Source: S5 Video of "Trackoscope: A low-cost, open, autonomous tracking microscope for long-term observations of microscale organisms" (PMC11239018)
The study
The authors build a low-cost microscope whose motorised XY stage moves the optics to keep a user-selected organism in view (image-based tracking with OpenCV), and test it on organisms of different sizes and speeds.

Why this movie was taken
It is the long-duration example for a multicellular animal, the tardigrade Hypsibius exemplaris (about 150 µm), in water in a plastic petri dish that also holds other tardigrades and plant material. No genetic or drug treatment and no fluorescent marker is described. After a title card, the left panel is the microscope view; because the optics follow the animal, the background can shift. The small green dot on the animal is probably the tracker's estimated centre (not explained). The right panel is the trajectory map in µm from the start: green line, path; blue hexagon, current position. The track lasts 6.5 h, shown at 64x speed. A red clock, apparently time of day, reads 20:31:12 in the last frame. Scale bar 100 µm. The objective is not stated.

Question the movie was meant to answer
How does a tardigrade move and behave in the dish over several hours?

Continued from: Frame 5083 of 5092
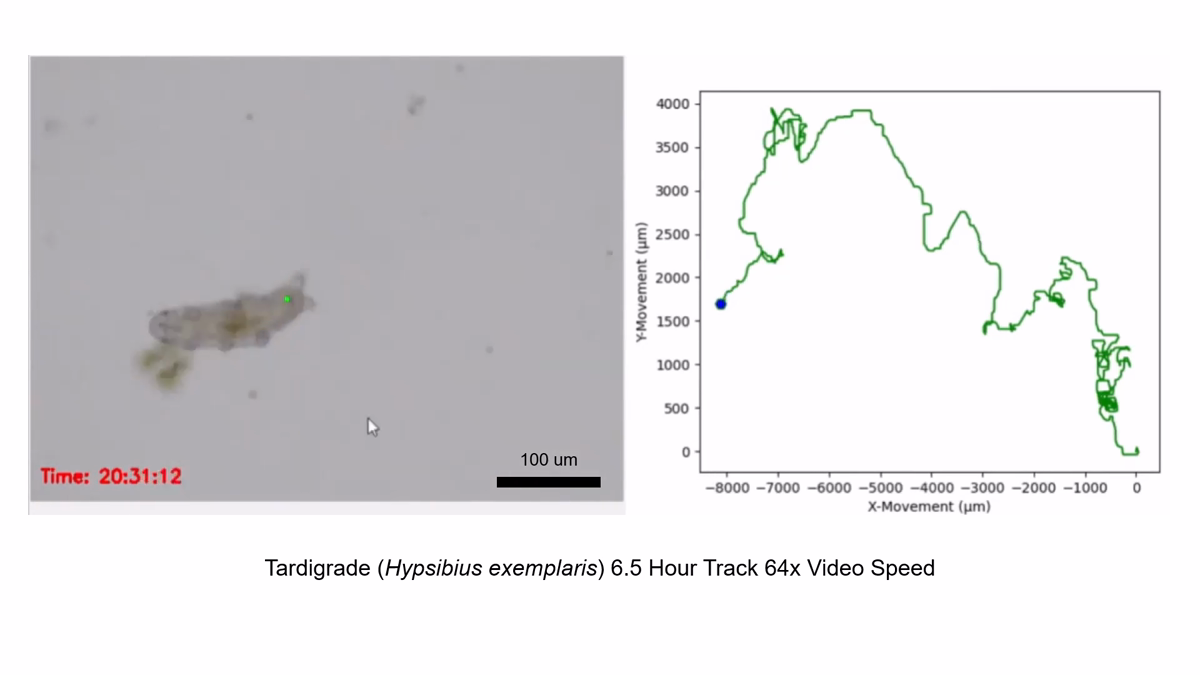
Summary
The tardigrade moves by clawed legs, while trunk muscles working against body-cavity pressure bend, shorten and stretch it. At 14:28 it writhed on its side, gaining little ground. From about 14:35 to 14:54 it stayed among debris clumps, probably snagged, until it stretched and came free. It then travelled slowly, about 1–2 µm/s, with its best upright, head-first crawling around 15:25–15:37. At 15:30 it met another tardigrade almost head to head, and both reoriented within 40 s.

After more writhing and four minutes held against a clump (15:49–15:54), it stayed in place from 16:08 to 18:05, shortening, legs spread, and pivoting about 50° back and forth between 16:47 and 16:55. By 18:15 it was travelling and was soon longer and faster, reaching 6–7 µm/s on the map around 18:28–18:33. It rested again from 18:45 to 19:59, then stretched, looped locally past other tardigrades and ran off. From 20:27 to the end it travelled with a greenish clump at its front end. Claws, muscle tone and cavity pressure as causes are inferred.

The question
The movie answers this partly. One tracked tardigrade alternated local looping, winding travel and long stays, which filled about half of the six clock hours, and ended about 8.3 mm from its start on the map. Debris could hold it (frames 287–430), but it also passed or left clumps freely (frames 859, 3444) and finally moved one along (frame 5083), so no steady attraction appears. Frames 1662–2652 and 4082–4720 show the stays, confirmed by fixed specks or clumps; frames 914, 3444 and 5083 show directed crawling. Stepping and feeding are not resolved. Early map loops are unreliable, though a landmark check near 18:35 agrees with the map at about 3 µm/s. A tracker switch is not excluded across the missing minutes between 18:07 and 18:12. One animal cannot show what is typical.

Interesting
First, two stays of about 117 and 74 minutes were reversible, and in both the animal stopped while long, about 165 µm, and only minutes later shortened to 120–130 µm. It was long again soon after departure. Falling asleep-like settling with altered muscle tone is possible. The order is clear, sleep only a guess; stranding on the back could also explain it. Test arousal threshold and rebound after deprivation, recording which side faces down.

Second, travel after the first stay was several times faster than before. Rest, better claw grip or recovery from handling could explain it, as could a different animal. Slim shape accompanied the speed, as among individuals on agarose [PMC11410187], but neither need cause the other. I have moderate confidence in the change, low in any cause. Track individually housed animals on smooth and textured surfaces, with calibrated stage positions.

Third, debris had opposite effects: clumps early on coincided with curling and little progress, whereas the last one went along for about 850 µm on the map. Body posture, clump size or which legs are hooked may decide between being held and carrying a load. The contrast is clear, the cause unknown. Film claw contacts from below at high speed, with clumps of known size.

